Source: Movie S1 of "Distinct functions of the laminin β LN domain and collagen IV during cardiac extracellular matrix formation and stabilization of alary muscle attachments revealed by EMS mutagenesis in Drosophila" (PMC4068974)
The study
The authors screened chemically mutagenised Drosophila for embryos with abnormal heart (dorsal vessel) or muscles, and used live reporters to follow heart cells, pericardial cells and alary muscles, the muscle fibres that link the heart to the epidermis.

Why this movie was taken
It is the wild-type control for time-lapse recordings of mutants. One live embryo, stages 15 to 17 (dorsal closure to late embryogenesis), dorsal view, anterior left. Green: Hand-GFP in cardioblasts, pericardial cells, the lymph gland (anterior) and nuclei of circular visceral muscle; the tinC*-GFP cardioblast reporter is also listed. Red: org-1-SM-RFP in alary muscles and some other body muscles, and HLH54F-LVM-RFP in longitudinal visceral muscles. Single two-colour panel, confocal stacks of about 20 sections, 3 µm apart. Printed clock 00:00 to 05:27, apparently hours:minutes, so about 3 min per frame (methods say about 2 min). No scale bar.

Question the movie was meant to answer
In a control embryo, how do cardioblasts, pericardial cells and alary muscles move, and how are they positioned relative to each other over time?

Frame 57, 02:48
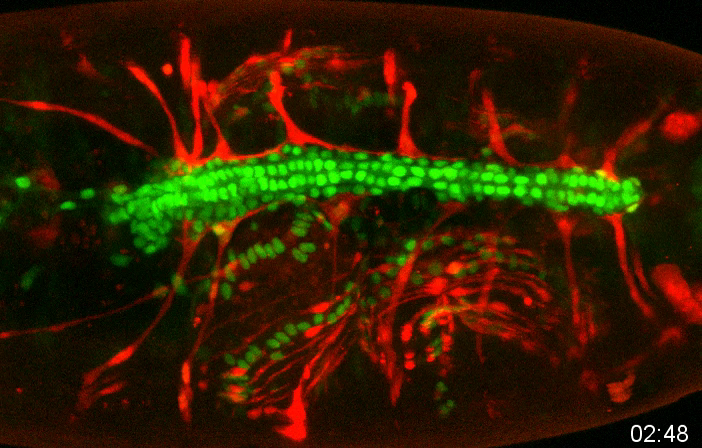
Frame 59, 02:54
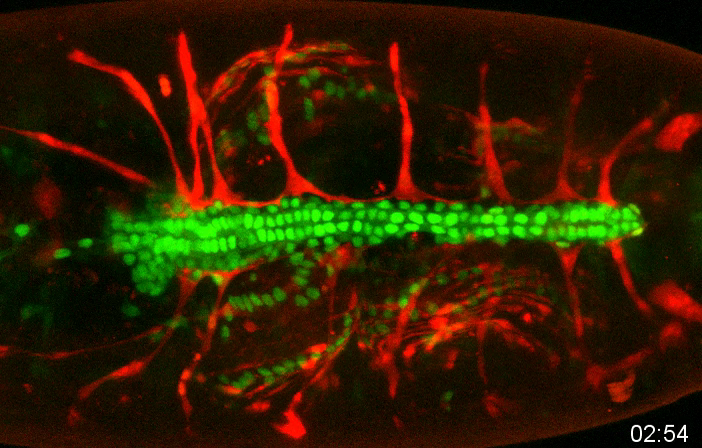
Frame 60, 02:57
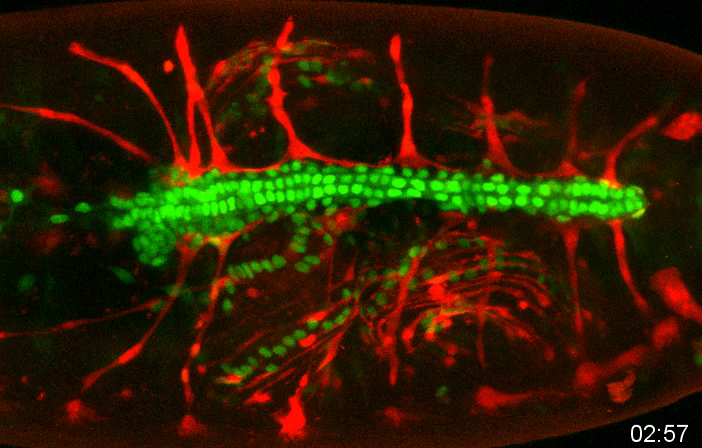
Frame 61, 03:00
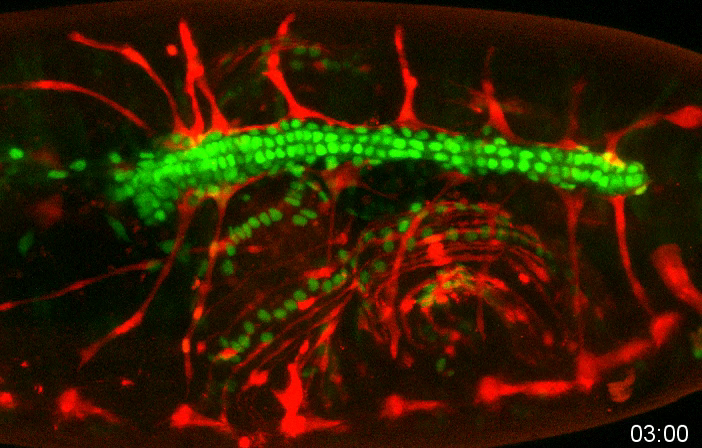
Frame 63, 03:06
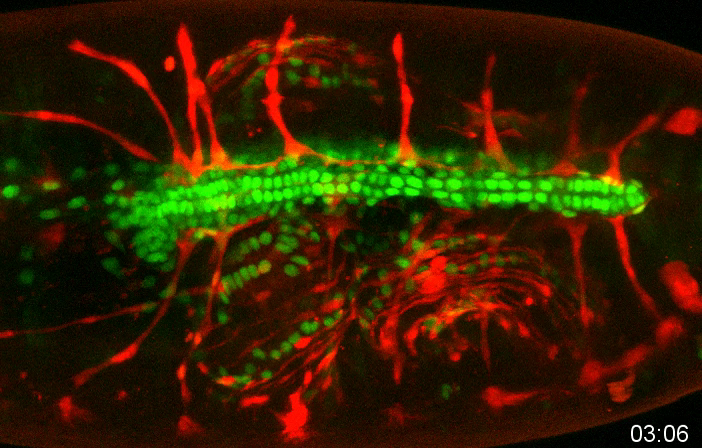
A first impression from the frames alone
The heart repeatedly peaks at the same alary foot, which suggests a local pull or hinge rather than only a broad gut push. In the frames, bows toward this flank at 02:48, 03:00, 03:21, 04:12, 04:45, 05:15 and 05:24 have their apex at or very near the same alary foot. By 04:45 to 05:24 the bow looks like two fairly straight arms meeting at an angle. The large swings to the other flank (05:06, 05:27) form a smoother curve. A broad midgut push should give a rounded bow whose apex can wander. A fixed, angular apex fits traction at one tether, a stiff attachment, or a hinge between heart regions. Active contraction of this alary muscle is inference; the notes treated the muscles mainly as passive tethers.

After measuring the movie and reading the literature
Fly heart keeps its bend at one anchor
In one normal fly embryo the heart tube has its sharpest bend beside one anchoring muscle in 24 of 25 frames where it is shifted to that side, but also in 12 of 12 frames near rest, so the place of the bend is no evidence that the muscle pulls.

Cause cannot be tested here: there is one wild-type embryo, no cut muscle, no calcium signal and about three minutes between frames. The test that could be run, comparison with rest, came out against the first reader's argument.

The place is right. The sharpest curvature of the heart lies beside one upper alary foot in 7 of 7 named bows and 24 of 25 usable bows. The outermost point is less fixed, 19 of 25. But the sharpest curvature is there in 12 of 12 near-rest frames too, and the heart edge peaks there in 6 of 6 sampled frames at 02:09-02:39, before the listed bows. Any sideways push on a tube already bent would keep this apex, so it does not separate a pull from a gut push.

Subtracting the rest shape shows what a bow adds. In 16 of 16 early bows the added movement is centred well behind the foot, typically near x 384. From 04:33 it is centred on the foot in 4 of 9. The late angle is about 3.4 degrees larger at equal shift, with a wide interval (0.3-6.3) and frames that are not independent. Several late frames show stacked nuclei or a second heart, because the tube moved during recording. Smear does not predict a larger angle, but of four little-smeared late bows only two are angular. A late hinge is possible, not shown. The opposite swings are doubled, so the smooth-versus-angular contrast is untested.

The muscle gives no clear answer. It shortens more than its neighbour in only 7 of 21 frames. It is more crooked than at rest in 14 of 21, yet slightly straighter in all seven measured early bows. Lengths are projections and follow heart position, so a pull is neither supported nor excluded. Gut tracking was too poor to judge.

None of the three other films repeats it; none is wild type, and two lack fast swings or the relevant region. The film without alary muscles has a bent heart at another position, so bends can form without them.

The paper names fast late movements and shows the mild peak in Fig 5D without comment. The nearest opened work, a review, describes alary muscles as deformable, perhaps passive, tethers that hold organs in place. What remains new is small: the position of one standing bend in one embryo, and a hint that it deepens late. Fast volumes in several embryos, with this muscle cut, would decide.

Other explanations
1. Active pull by this muscle, about 12%. For: the source paper infers pulling by contracting alary muscles in mutants; 4 of 9 late bows have their added movement centred at the foot; slight straightening in early bows. Against: 0 of 16 early bows centred there; no selective shortening (7 of 21). Contraction itself untested.

2. Passive hinge or stiff foot, about 45% as a contributor. For: two straight arms in some late bows, late rise of angle. A finer green texture in front of the foot (centroid spacing 10.1-11.4 v 12.2-13.0 px, 6 of 6 frames) is weak: peaks hit the 20 px limit and pericardial cells are included. Against: early added bending lies further back; only 2 of 4 narrow late bows are angular.

3. Sections joined from different moments, about 30% as a contributor to the sharpest angles. For: stacked nuclei in 96, 98, 109; ends at a second position in 100, 102, 106. Against: same place in unsmeared frames, and band width does not predict a larger angle.

4. Midgut push, not excluded. Gut matches move the same way in some bows (61: gut -25, heart -69 px; 68: -22, -49), the opposite way in others (86, 106, 108); correlation 0.41, poor match scores. A push on a tube already bent would also give a fixed apex.

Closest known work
Nearest opened: PMC10822924 (2024 alary muscle review, passages). Same: alary muscles described as extremely deformable and possibly passively deformed in crawling larvae; A1-A3 T-shaped along the aorta; they hold organs in place, and their loss collapses the heart and relaxes curvature limits on the airways. Differs: larva; no fixed heart bend in the passages read.

PMC4068974 (source, opened in passages): same film, fast movements named, bend not described.

PMC3898071 and PMC5936059: search listings only, not opened. Anchoring of renal tubules by alary muscles; heart positioning by cardiac matrix. The 2020 larval study by Bataille et al. was not found in the open set and not read.

Left as new: the measured place of one standing bend in one late embryo, and a possible late gain in angle.

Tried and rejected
Slack folding of the muscle as a general rule: not supported, more crooked in only 14 of 21 frames and slightly straighter in all 7 measured early bows. Selective shortening: 7 of 21. Automatic muscle paths failed in 109 and probably 88 and 91, which were left out. Gut block matching: too poor to judge. Spacing change at the foot: weak, limited by the method. No-alary-muscle film as control: bends 14-28 deg without those muscles, so an angle alone proves no tether, but genotype, place and direction differ. Smear as the full cause of late angles: not supported by the width fit. Seven searches found no report of this bend.

